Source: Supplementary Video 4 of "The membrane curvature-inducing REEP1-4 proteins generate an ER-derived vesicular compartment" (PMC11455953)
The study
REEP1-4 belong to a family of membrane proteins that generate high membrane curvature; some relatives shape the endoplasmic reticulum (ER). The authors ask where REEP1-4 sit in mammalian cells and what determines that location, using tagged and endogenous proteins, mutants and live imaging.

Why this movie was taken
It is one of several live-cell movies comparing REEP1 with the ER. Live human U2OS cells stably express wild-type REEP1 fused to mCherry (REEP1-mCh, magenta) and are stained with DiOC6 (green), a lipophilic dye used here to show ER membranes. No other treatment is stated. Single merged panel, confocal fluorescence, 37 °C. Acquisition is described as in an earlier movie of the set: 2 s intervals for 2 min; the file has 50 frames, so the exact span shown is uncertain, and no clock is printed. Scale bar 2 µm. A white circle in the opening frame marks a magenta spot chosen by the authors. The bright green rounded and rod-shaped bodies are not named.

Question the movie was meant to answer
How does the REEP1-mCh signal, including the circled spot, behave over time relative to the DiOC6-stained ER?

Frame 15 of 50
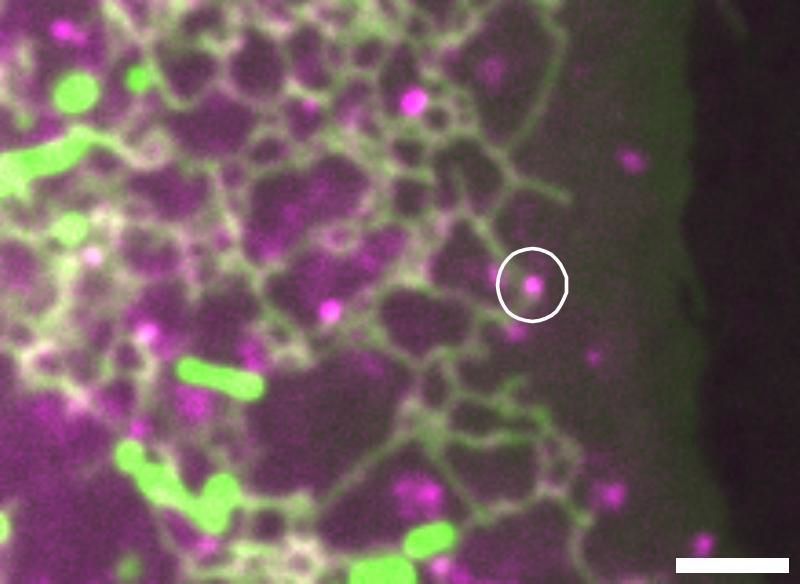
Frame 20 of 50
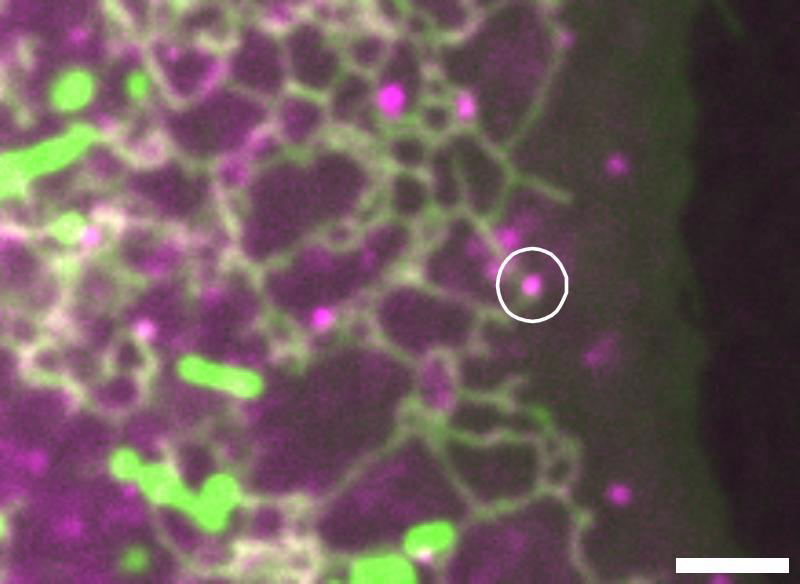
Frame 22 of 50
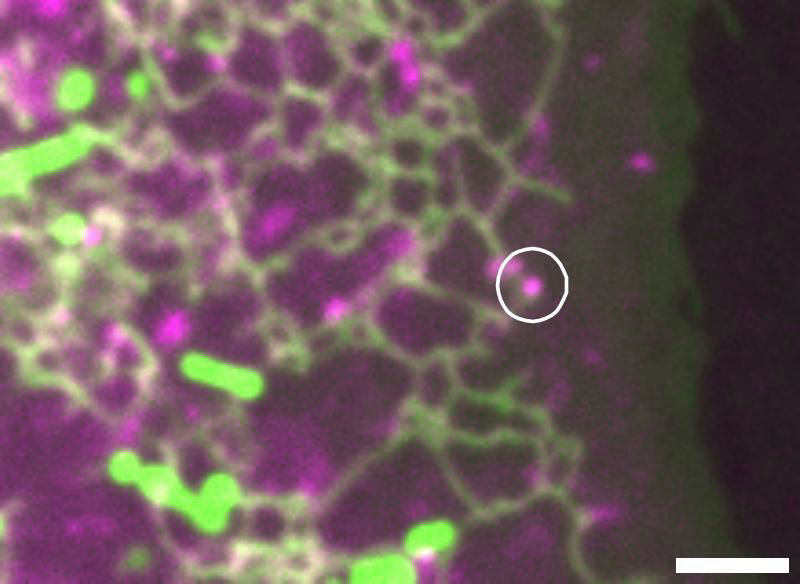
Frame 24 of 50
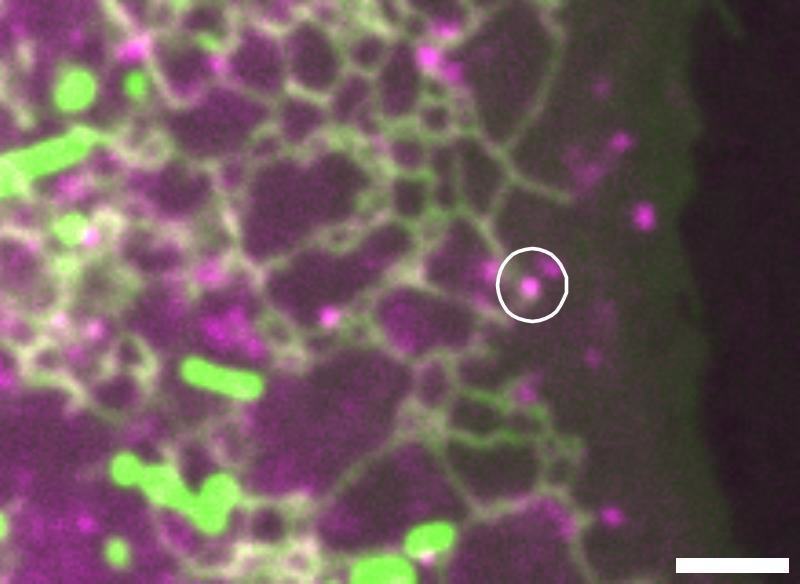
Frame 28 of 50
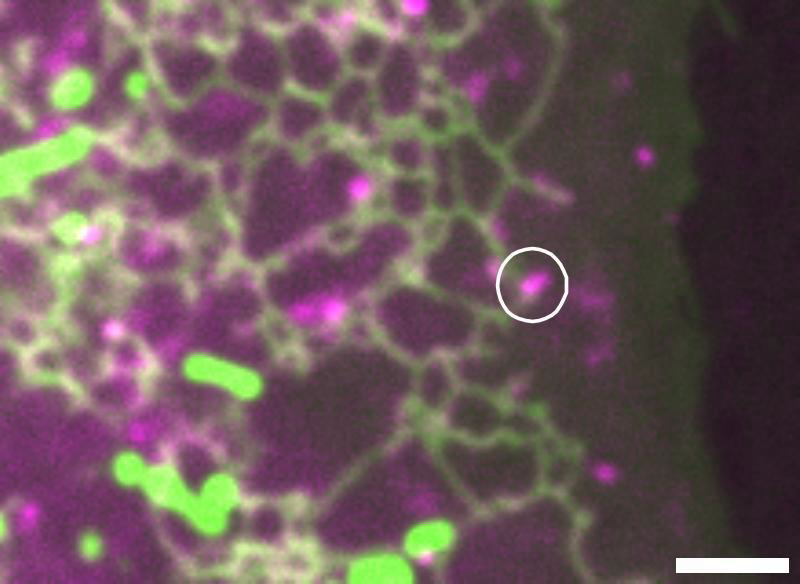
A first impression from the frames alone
A REEP1 punctum docks on a round mitochondrion, stays over a minute, and later creeps around its surface. Seen: a pale REEP1 spot lies just below the round body in frames 15-16, touches its outer lower side by frame 17 and remains in contact to frame 50. The body hardly shifts, but the spot's contact point moves round the rim toward the underside between about frames 43 and 48. A hooked ER tubule lies alongside. Other REEP1 bodies touch mitochondria for only one to three frames. Established: REEP1 has been reported at ER-mitochondria contacts. Inference: this may be a tethered REEP1 membrane that can slide on the mitochondrial surface, or a REEP1 domain in contacting ER. The notes record persistence but not the arrival followed by creep.

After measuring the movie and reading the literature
A REEP1 spot lands on a mitochondrion, stays
In one cell, a tiny REEP1-marked spot arrives beside a round, probably mitochondrial body, stays at its edge for about a minute or more and shifts around that edge mainly in one jump; one similar, shorter visit was seen in one other movie, and the data cannot tell whether the spot holds the mitochondrion itself, ER lying against it, or neither.

The tests that would show docking on a mitochondrion (outer-membrane marker, luminal ER marker, depth resolution) cannot be run on these movies. The one that could, whether long-staying REEP1 spots favour these bodies, did not support it: 2 of 12, against 0.9 expected anywhere in the cell (p=0.22) and 1.8 on dye-stained membrane (p=0.57), with low power. What follows is therefore a description of two events.

REEP1 sits on roughly 30 nm vesicles that mostly dart about independently of the ER, while a few stay with ER for minutes (source text). In this movie a round, dye-bright body about 0.6 um across has no REEP1 spot at the relevant rim in frames 10-14. A pale spot appears half a micrometre away at frames 15-16, streaks inward and is at the rim by frame 17. It is found there in all 34 remaining frames, about 66 s at the stated interval, 0.36 um from the body centre. Its contact angle drifts from about 21 to 35 degrees by frames 39-47, then jumps to 62 degrees between frames 47 and 48, a step of about 0.16 um. Body and hooked ER tubule stay within about 2 px; a free control spot does not jump; signal leaves the old site as it fills the new one. 'Creep' is thus slow drift plus one step. A spot swap cannot be excluded, and a spot at an ER junction wandered as much.

A second spot in the same movie lingers for tens of frames under an oval body, contradicting the reader's 'one to three frames', although 36 of 37 rim tracks were that brief. In Supplementary Video 2 a weaker spot arrives at a round body at frame 18, stays until about 32, is underneath at 33 and gone by 36. Video 3 was too crowded to test.

The authors label such bodies mitochondria, so that identity is reasonable but unmarked here. I favour a REEP1 vesicle parked where ER meets a mitochondrion (about 50%); direct capture by the mitochondrial surface is possible (about 20%). Which membrane holds it, and what moved it, are untested.

The passages and figures read do not describe REEP1 docking or dwell on mitochondria. The nearest paper opened shows other ER-derived vesicles touching mitochondria (PMC7112762); REEP1 at ER-mitochondria contacts is reported in a paper I could not open. This is a modest new case of a known kind.

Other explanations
(1) REEP1 vesicle held by the mitochondrial surface and sliding on it, about 20%. For: near-constant radius over a 40 deg change in angle; similar visit in Video 2. Against: no excess of long dwellers at bodies; ER touches both bodies; resolution about 0.2 um; one step dominates the 'sliding'; an ER-junction spot wanders too.
(2) REEP1-rich domain of continuous ER beside the mitochondrion, about 10%. For: REEP1 is linked to ER-mitochondria contacts in cited work. Against: sudden arrival from a distance with a streak; authors find no DiOC6 link between punctae and ER.
(3) Chance neighbour: parked on something else (microtubule, peroxisome) or at another depth, about 15%. For: single plane, null test not exceeded, other spots park far from bodies. Against: 34 frames at near-constant rim distance.
(4) Artefact or spot swap, about 5%. Drift and focus are made unlikely by whole-frame shift of at most 1 px and a stationary control; bleed-through by a dark site in frames 10-15. A swap in the 2 s between frames 47 and 48 cannot be excluded; amplitude is similar across it (0.37 to 0.42).

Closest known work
Nearest opened: PMC7112762 (passages): ribosome-associated vesicles, mobile ER derivatives in direct contact with mitochondria in 26 of 104 cryo-tomograms showing both; puncta sometimes stall. Same: mobile ER-derived body, mitochondrial contact. Different: other vesicle and markers, static contacts. Left as new: a REEP1 spot seen live arriving, staying and shifting at a probable mitochondrion (2 events).
Lim et al. 2015 Ann Neurol (PMC4681538; not open), known only through PMC9959426 (passages) and PMC11318672 (passages): REEP1 acts at ER-mitochondria contacts, fewer with mutant REEP1. Could not be checked for live dwell data, so novelty is provisional.
PMC11318672 (passages): REEP5 tethers ER to mitochondria through MFN1/2 and bound strongest among the REEPs; REEP1 was not the tether.
PMC11455953 (source, passages): REEP1 vesicles parking on ER for minutes; same behaviour, other partner.

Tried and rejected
AGAINST THE READING: long dwellers not enriched at bodies (2 of 12; p=0.22, 0.57), with a hand-merged spot list and an arbitrary 14 px cut-off. Most rim tracks are brief: 36 of 37 in the main movie lasted 3 frames or less. ER-junction spot wanders as much as the rim spot. The Video 2 event links automatically for only 10 frames and is weak. 
METHODS DROPPED: body centroid from a green threshold merged with the lower lobe and the spot, so edge-template tracking was used. Testing for dye-stained ER under the spot: the merged, saturated display lowers green wherever magenta is strong, so the dip is unusable. Persistent magenta around bodies in checks is an unmixing halo.
CAUSES MADE UNLIKELY: drift, focus, bleaching, bleed-through (mean green falls about 4%).
OPEN: dye or light stress on mitochondria (bodies rounded; one oval rounds up); search a check gave nothing directly relevant.

